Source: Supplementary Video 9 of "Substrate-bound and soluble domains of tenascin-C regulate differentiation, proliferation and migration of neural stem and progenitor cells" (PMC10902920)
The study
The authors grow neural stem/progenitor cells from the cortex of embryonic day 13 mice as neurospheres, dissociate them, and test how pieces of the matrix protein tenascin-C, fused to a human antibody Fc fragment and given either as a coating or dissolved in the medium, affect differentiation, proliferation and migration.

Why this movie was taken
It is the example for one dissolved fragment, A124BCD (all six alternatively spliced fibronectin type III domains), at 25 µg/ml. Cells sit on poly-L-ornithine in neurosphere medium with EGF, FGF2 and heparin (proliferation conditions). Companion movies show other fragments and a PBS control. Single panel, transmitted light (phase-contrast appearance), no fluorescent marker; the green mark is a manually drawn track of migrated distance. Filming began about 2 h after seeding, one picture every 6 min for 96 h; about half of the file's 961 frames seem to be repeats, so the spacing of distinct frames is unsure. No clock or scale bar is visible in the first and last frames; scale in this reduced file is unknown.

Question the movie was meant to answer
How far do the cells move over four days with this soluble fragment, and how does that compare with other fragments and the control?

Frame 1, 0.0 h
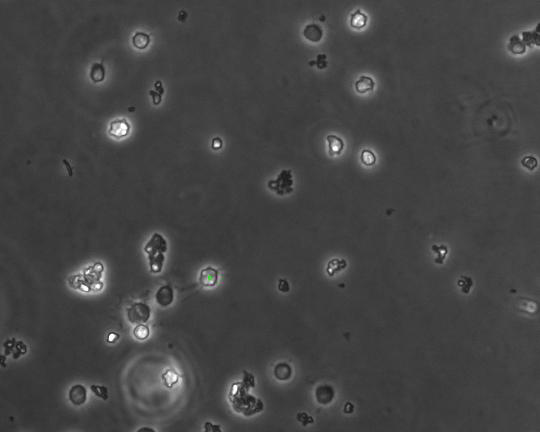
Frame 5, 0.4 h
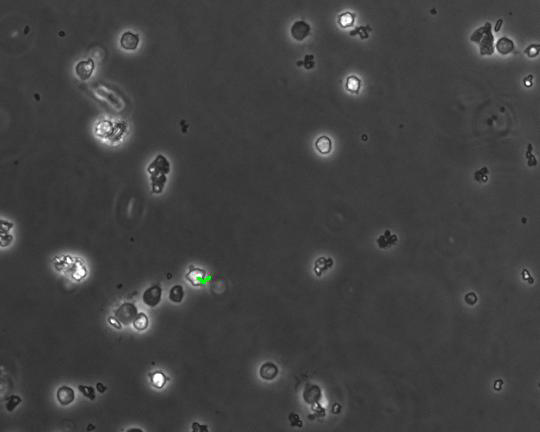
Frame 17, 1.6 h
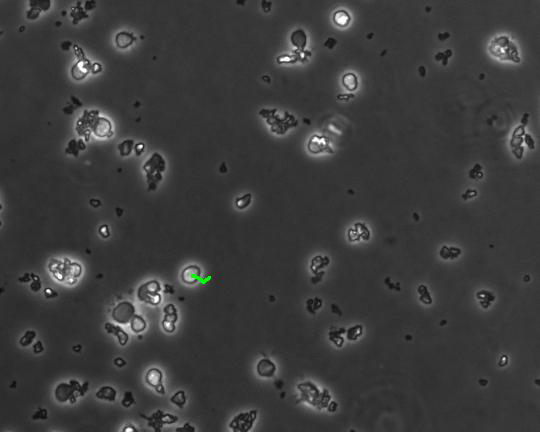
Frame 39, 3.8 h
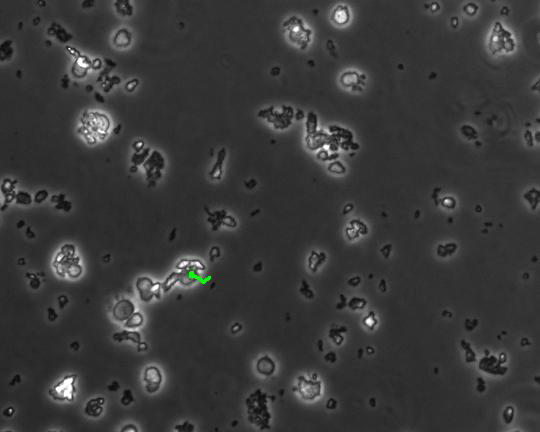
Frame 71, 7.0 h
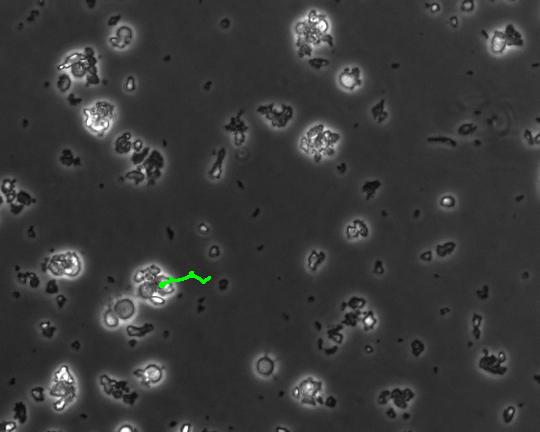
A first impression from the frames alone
The grey pivot may be the first phase-dark cell, which recovered, then died, and held the living cluster for more than 60 h. Seen: a smooth phase-dark body occupies this site in the first frames, gains a bright rim by about 12 h, looks granular between about 18 and 28 h, dulls at 30.1 h, and by 32.9 h a clearly smaller grey body sits in almost the same place, where it stays to the end. The notes treat the early and late bodies separately. Inference: they are one cell that shrank and died at about 28-33 h. The tracked cells would then be pivoting around a corpse, so their short net displacement may reflect tethering to dead material rather than low motility. Neural progenitors elsewhere can engulf dead cells, so a stalled engulfment contact is possible. A living quiescent cell, or a swap of bodies during overlap, remains possible.

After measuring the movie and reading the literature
Fixed cell dies beside a cluster; no tether shown
In one movie, a fixed cell touching the tracked cluster swelled, suddenly shrank to a dead-looking remnant and stayed for nearly three days, while the cluster left it once and came back, so a permanent tether is not supported.

No viability dye and no overlay-free footage exist here, so death and any bond between bodies cannot be tested directly. Everything below rests on one body and one cluster in one movie.

The reader's suspicion about identity is probably right. The grey body at the base of the tracked cluster is the phase-dark cell seen at the start. After an early shift of the field it keeps its place. It brightens over 12 h (interior mean 80 to 131) and looks like an attached, rounded cell until about 28 h.

It then changes abruptly. Between frames 285 and 301 its free rim moves out from 9.75 to about 11.3 px and it turns smooth and dark. In the next kept frame, 12 min later, the rim is at 5.5 px. The place and a central bright streak are kept, and the only visible candidate for a swap was already a separate bright cell. Against this, the texture match drops to 0.71 and the lower rim later reads nearly its old value, probably through neighbours. An isolated cell in the field also swells, from 9.1 to 11.0 px, and ends as a similar grey, unmoving body. But it shrinks over about 20 h and loses two thirds of its brightness, while the pivot shrinks at once with no fall in mean. Swelling then rupture is the recognised label-free look of lytic death; the exact kind here is open.

The second half of the claim, that this corpse held the living cells and made their path short, is not supported. The cluster left once, at about 53 h: the ring round the body falls close to background and the track head goes to a median of 59 px before returning. That is one departure of one cluster. It was similarly close before and after the shrinkage (27 and 29 px), though that measure is biased, and the growing track box is weak evidence. In favour of contact, the cluster returned and lingered for over 30 h, and a second grey remnant is uncovered in the final frame. A hidden strand cannot be excluded. One soluble A1D cell stays within 23x31 px without a pivot, so short displacement does not require a corpse.

Fig. 11D shows this field, and the Methods include cells that died; Fig. 9 was not opened. Live neural cells binding corpses is known, mainly for astrocytes. What remains is one well-timed, probable cell death and a caution about reading motility from this track.

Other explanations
1. Swap of bodies between frames 301 and 303. For: texture match drops to 0.71, and a round bright cell lies about 18 px to the right afterwards. Against: that neighbour is already visible and bright at 297-301, while the pivot was dark with a central streak still seen at 303. About 12%.
2. Living quiescent cell. For: interior stays fairly bright. Against: it loses about half its area in 12 min and stays fixed and small for 66 h. About 8%.
3. Nibbling or rupture by the cluster. For: a bright process lies over the body at frames 289 and 293, just before swelling, and the collapse is faster than in the isolated cell. Against: no uptake is seen and the remnant persists. About 8%, untested.
4. Permanent corpse tether: 1 of 1 cluster left. A thin strand, or the second remnant, under the green line cannot be excluded. About 7%.
5. Focus or drift artefact: debris nearby is registered. About 2%.
These overlap and need not sum to one.

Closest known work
Nearest: PMC3312890 (opened by passages): mouse E14 cortical stem-cell-derived cultures; astrocytes bind, gather and engulf dead cells, and 21 of 26 neurons touching free corpses died. Same: live embryonic cortical cells in contact with corpses. Differs: differentiated, injured cultures, with TUNEL and electron microscopy. Left as new: only one example of a progenitor cluster resting on, leaving and returning to a dead-looking neighbour.
PMC6994697 (opened by passages): label-free time-lapse of lytic death (swelling, then rupture, adherent) versus apoptosis in prostate lines; same sequence, with dyes.
PMC10902920 (source, opened): same movie and migration measure; allows for cells dying, not for contact with them in the passages read.
PMC9013340, PMC4669715, PMC3728300: abstract openings only, on tenascin-C and adult stem-cell motility, and on molecular tethering of apoptotic cells by phagocytes. My searches found no paper on engulfment by neural progenitors, so that statement of the first reader stays untested.

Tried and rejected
First script returned nothing, rewritten. The ring fit loses the body during overlaps (about 15-17 h and 75-78 h), so fixed-point rim profiles and raw frames carry the conclusion. Dark-object counts (134 here at 12 h, 2-71 in five others) mix debris with cells and depend on background; not used as a death rate. Growth of the track box and before/after track distances are kept only as weak evidence. Permanent tethering was considered and not supported; engulfment was not seen.

